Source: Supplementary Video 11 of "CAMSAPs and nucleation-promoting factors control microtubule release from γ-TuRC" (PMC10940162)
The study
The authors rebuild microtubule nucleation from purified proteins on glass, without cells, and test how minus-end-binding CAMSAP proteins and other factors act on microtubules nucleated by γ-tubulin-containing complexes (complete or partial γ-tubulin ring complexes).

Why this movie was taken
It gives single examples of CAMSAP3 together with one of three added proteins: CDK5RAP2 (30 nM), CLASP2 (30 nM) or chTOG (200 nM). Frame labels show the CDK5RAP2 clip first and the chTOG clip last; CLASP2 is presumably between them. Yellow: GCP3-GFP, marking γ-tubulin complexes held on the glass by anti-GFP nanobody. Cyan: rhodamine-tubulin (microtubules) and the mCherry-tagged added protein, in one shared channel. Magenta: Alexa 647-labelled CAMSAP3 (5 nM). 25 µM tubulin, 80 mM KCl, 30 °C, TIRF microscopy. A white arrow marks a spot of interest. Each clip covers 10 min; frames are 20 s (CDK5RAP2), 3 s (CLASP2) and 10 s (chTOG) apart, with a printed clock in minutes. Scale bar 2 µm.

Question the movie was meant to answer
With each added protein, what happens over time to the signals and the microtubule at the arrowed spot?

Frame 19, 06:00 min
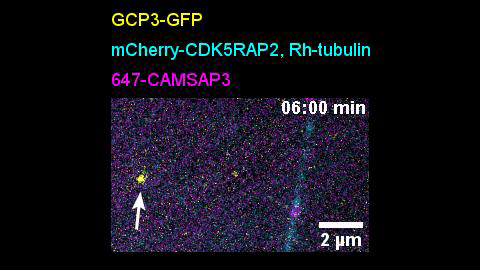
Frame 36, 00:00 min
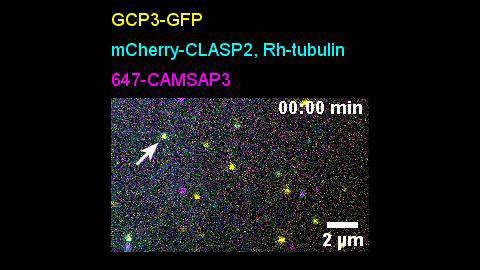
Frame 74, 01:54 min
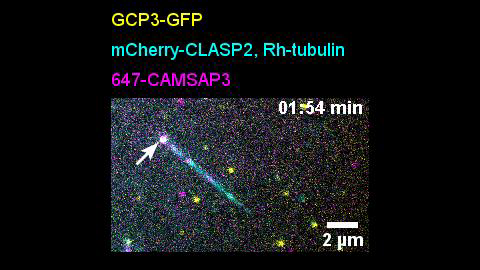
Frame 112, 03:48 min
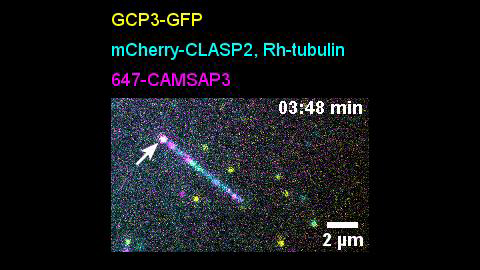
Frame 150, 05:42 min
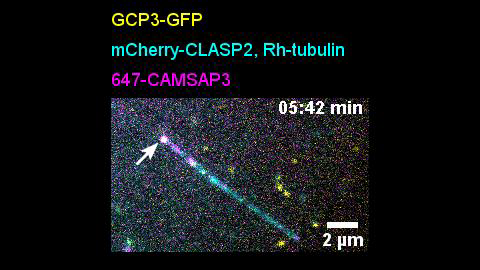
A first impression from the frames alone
A CAMSAP3 patch sits where the lattice loss will stop about 20 s before the loss. Seen: at 2:30 a bright CAMSAP3 patch lies about 4.5 µm from the complex; it is absent in the sampled view at 2:06. Between 2:48 and 2:51 the microtubule loses its outer half and is left ending at about 4.5 µm, from where it regrows. At 2:57 the new end has no strong CAMSAP3, but at 3:21 a patch is again near 4.2 µm, just behind the growing tip. Established: CAMSAPs stabilise lattice they decorate, and CLASP2 promotes rescue and lattice repair. Inference: the patch could mark a defect where the lattice broke, or a stabilised segment that halted shrinkage so that CLASP2 could restart growth. CAMSAP3 on the lattice is mobile in this clip, so one coincidence may be chance.

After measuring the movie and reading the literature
CAMSAP3 spot near one break: probably chance
In one event in one clip, a microtubule suddenly lost its outer 4 µm and regrew from the stump; a CAMSAP3 spot seen there earlier had gone 12 s before the last intact frame, and such spots visit this microtubule often enough that the match is no evidence of a link.

The decisive tests could not be run: statistics over many losses, separate CLASP2 and tubulin channels, and a matched condition without CLASP2. Everything below rests on one loss in one microtubule.

That microtubule does lose its outer half abruptly. The tip is 8.52 µm from the γ-tubulin complex at 2:48 and 4.45 µm at 2:51, while the inner lattice and a nearby surface GFP spot are unchanged. No frames repeat within the clip. The stump creeps at 0.8 µm/min for about 24 s, then grows at 2.5 µm/min.

The CAMSAP3 patch is real but brief. It appears from 2:21, peaks at 2:30 at 4.45 µm, lies at 4.77 µm at 2:33, and is gone by 2:36, 12 s before the last intact frame. A separate spot flashes at 5.03 µm at 2:45. None is on the outer lattice in the frames bracketing the loss, and no strong one is on the stump while it pauses. By the first reader's own test, that the patch leaves before 2:48, the idea fails.

Chance is enough to explain the match. A random site at that moment had a spot within 0.3 µm in the preceding 24 s in 21% of draws for strong spots and 56% for all. A longer-lived patch later in the clip was followed by no loss. Against this, the 4.5 µm patch was the strongest on the outer lattice in the last 30 s, and the chance test ignored dwell, so a link is not excluded.

CLASP2 holding the stump is the likeliest cause, but it is inferred. The cyan signal had a stationary patch at 4.65 µm before the loss and a brighter one there after regrowth. It mixes CLASP2 with tubulin, is one of eight peaks, and was barely above its inner neighbour. The nearest opened paper, from the same laboratory, shows that 53% of laser-cut plus ends regrow directly in 30 nM CLASP2α (PMC7280784). The source paper marks a CLASP2 rescue in Extended Data Fig. 2d; its Fig. 5d shows this clip but skips the loss.

Break or fast catastrophe stays open. At least 81 µm/min is needed, against 59 µm/min for the fastest step in Video 4, which leans towards a break. The tip's 18 s pause leans towards catastrophe, and no fragment was seen. None of five other movies offers a matching event.

The loss and regrowth are confirmed; the CAMSAP3 link is not supported.

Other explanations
1. Lattice break near 4.5 µm, outer piece floating off (about 55% given the loss). For: >=81 µm/min exceeds the fastest step in Video 4, 2.95 µm in 3 s or 59 µm/min (one released microtubule, which may partly have left the TIRF field); outer lattice was full-intensity one frame before. Against: no fragment seen, no bend before (lateral position within about 1.3 px), and the tip had just paused.
2. Catastrophe with rescue (about 45% given the loss). For: tip slowed to 0.23 µm/min over the last 18 s; CLASP promotes rescue and mildly raises shrinkage rate (PMC6035287). Against: needs at least 1.4 times the fastest step measured here. The 3 s interval cannot settle 1 against 2.
3. CAMSAP3 marks a defect or a stabilised segment: about 5%. For: position, three strong frames, nothing excludes a lasting effect of a brief visit. Against: it moved outward and left before the loss; absent from frame 93; chance matches common.
4. Outer part lifting out of the TIRF field: about 2%. Against: steady regrowth from 4.45 µm on a deflected path. For: the sudden 3.2 µm microtubule at frame 44 shows landing can occur.
5. Splice or display artefact: excluded.

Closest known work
Nearest: PMC7280784 (opened at passages), same laboratory. Same: with 30 nM CLASP2α, a new plus end made inside the lattice holds and regrows. Differs: laser cut, no CAMSAP3 or γ-TuRC; CLASP2α intensity before irradiation did not differ between sites that repaired and sites that broke. Left as new: only an unsupported CAMSAP3 coincidence in one event.
PMC6035287 (opened at passages): CLASP2 suppresses catastrophe and promotes rescue; no CAMSAP.
PMC10940162 (source, opened): CLASP2 rescue; rescue from a CAMSAP3 stretch.
PMC3260198 (abstract only): GMPCPP islands set rescue sites.
PMC9998277 (abstract only): CAMSAP3 prefers expanded lattice; not about breaks.
PMC13345139 (preprint, abstract only): CLASP2 promotes repair of kinesin-1 damage.

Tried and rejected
CAMSAP3 persisting to the loss: no. Randomised sites: match common, but dwell time was not scored. Detached fragment or prior bending: none seen. Matching losses in five other movies: none; automatic detection failed in Video 5. Cyan patch at 4.65 µm as the true site marker: present before and after, but one of 8 peaks, barely above its inner neighbour before the loss, and tubulin and CLASP2 are mixed.

